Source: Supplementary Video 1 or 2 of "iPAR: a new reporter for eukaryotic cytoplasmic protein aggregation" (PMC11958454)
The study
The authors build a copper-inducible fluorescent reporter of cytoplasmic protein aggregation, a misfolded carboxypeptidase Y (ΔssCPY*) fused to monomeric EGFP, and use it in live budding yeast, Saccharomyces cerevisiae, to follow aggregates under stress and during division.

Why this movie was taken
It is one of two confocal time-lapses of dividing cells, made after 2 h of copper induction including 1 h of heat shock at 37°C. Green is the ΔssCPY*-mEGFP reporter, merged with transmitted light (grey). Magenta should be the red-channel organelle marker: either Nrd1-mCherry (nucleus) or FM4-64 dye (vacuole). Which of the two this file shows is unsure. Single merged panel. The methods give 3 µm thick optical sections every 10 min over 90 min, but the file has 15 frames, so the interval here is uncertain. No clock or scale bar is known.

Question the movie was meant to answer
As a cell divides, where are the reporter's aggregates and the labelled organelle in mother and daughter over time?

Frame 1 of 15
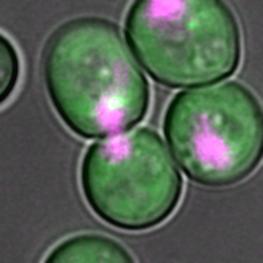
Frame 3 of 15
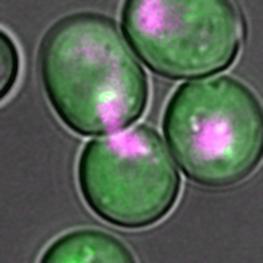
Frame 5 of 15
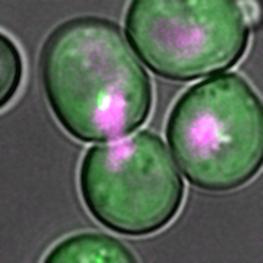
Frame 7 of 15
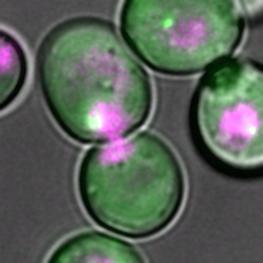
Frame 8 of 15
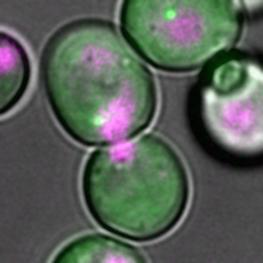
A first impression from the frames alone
Nucleus held across the neck for most of the movie, with back-and-forth movement, then released within about two intervals. Seen: the label spans the neck in every frame from 1 to 11. The bud lobe enlarges (3), shortens (5), becomes a knob (8), a finger (9), fades (10) and then a wedge (11). By frame 13 two masses are far apart. Established: in drug-delayed yeast, dynein draws nuclei into the neck as bowties (PMC4572706), and unstressed cells do not normally hold this long relative to separation. Inference: heat or misfolded-protein stress delayed anaphase while motor pulling continued, and the delay was reversible. The background mentions no mitotic delay. The frame interval is uncertain, and tilt through a 3 µm section could mimic some of the shuttling.

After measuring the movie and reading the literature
Yeast nucleus lingers in bud neck before dividing
In the one budding yeast cell that could be followed (1 of 1), the nucleus lay through the neck between mother and bud for the first 11 of 15 frames and then stretched apart, but no unstressed cell was filmed, so whether this was unusually slow, or caused by stress, is untested.

The tests that would show a stress-induced delay cannot be run here: there is no unheated or uninduced nuclear movie, no spindle or securin marker, no light control and no z-stack, and I found no wild-type neck-residence time in the papers I opened. What follows concerns one mother-bud pair, 1 of 1.

Budding yeast divides its nucleus without dissolving it, so the nucleus must thread through the neck into the bud, passing through bowtie, hourglass and dumbbell shapes as anaphase proceeds (PMC10298490). In this heat-shocked cell the nucleus sits in the neck for most of the film. Fig 6 prints the same pair under Nrd1-mCherry, so the label is nuclear.

The hold is seen. Neck signal was 131-168 grey levels in frames 1-11, against 32-64 beside it, then collapsed at frames 12-13. One object crossed the neck in 11 of 11 frames, then in 0 of 4. Fig 6's 0-90 min scale gives at least about 64 min; the Methods' 10 min interval would give 100. It began before filming.

The back-and-forth is weaker than described. The bud's share of nuclear signal fell from 0.52 in frames 2-3 to 0.17 in frame 10, then rose to 0.32 in frame 11. Other changes overlap within error. Total signal also varied from 122 to 188, so focus and clipped pixels may contribute, and the re-advance is one frame. 'Released' needs a qualifier: a thin thread still joins the two masses in the last red-only panel.

A dim extension runs into the mother, generally brightening toward frame 11 but unsteadily. Such flares are known in mitotic delay, yet stalled early anaphase would also look long.

I put prolonged mitosis in this cell at about 60%, and heat or misfolded protein as its cause at about 20%. Imaging light, copper, the tagged essential gene and ordinary variation are as plausible. Dynein pulling is an analogy with KP1019-treated cells, where neck-spanning nuclei fall from 65% to 5% without dynein (PMC4572706), the nearest known result.

The paper shows the hold in 4 of 8 Fig 6 panels without remarking on it in the passages I found, and presents nuclear inheritance at about 60 min as late but normal. No other movie opened could test repetition: one labels vacuoles, two are rotating projections, two were not viewed. What remains new is a single filmed example of unknown cause. The deciding test is to time neck residence in many cells, with and without heat, copper and light, using a spindle-pole marker.

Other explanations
Not mutually exclusive; all likelihoods are judgements.
1) Imaging light, dish conditions, copper or the tagged essential gene NRD1 slowed mitosis. For: repeated exposures in a tagged strain; the right neighbour turns very bright or defocused at frame 7. Against: the cell goes on to separate its nuclei. About 35%.
2) Ordinary variation, with a pair chosen because its division was caught. For: asynchronous cells, one pair, no control. Against: the length of the hold, but no baseline was measured. About 35%.
3) Stalled early anaphase rather than pre-anaphase delay. For: the nucleus already extends through the mother. Against: no separated bud mass until frame 12. About 35%; needs a spindle or Pds1 marker.
4) Focus or tilt makes the apparent retreat and re-advance. For: one section, total signal 122-188, clipping, and the re-advance is a single frame. Against: total is nearly level over frames 6-10 (164-184) while bud share falls from 0.29 to 0.17. About 40% for the movement; under 5% for the neck occupancy itself.
5) Aggregate tethers the nucleus in the mother. For: the green spot lies beside the mother-side mass in many frames of the hold and at frame 13. Against: not measured here, correlation only. About 5%.

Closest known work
Nearest: PMC4572706 (opened, passages). KP1019-treated yeast delay before anaphase; ~65% of large-budded cells have nuclei migrating across the neck, 5% without DYN1. Same: neck-spanning nucleus in large-budded cells. Different: DNA-damaging drug, scored populations, Pds1 and spindle-pole data. Left as new here: only one filmed example under heat plus misfolded reporter, of unknown cause.
PMC10298490 (review, opened, passages): bowtie, hourglass and dumbbell are normal anaphase shapes; flares arise in mitotic delay; nucleolar protrusions can cross the neck in mid-M arrest. Same shapes; not aggregate stress.
PMC12090705 (opened, passages): short and long hourglass nuclei in early and late anaphase; no hold.
PMC5895576 (opened, passages): losing Snf1 delays metaphase-anaphase through spindle misalignment; different cause.
PMC12143881 (abstract only): aggregates of an ER reporter cleared in mitosis; different question.
Searches for heat- or misfolding-induced mitotic delay gave no direct match among the listed hits; thin evidence of absence.

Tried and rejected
Two automatic segmentations merged or mis-split the cells and were discarded; numbers come from hand-placed necks with jitter tests. The red channel alone mixes in transmitted light, so red minus green was used. Repeated frames rejected. Vacuole identity of the label rejected by Fig 6 and by the ring-shaped vacuoles of MOESM2. Repeated shuttling rejected as not beyond error.

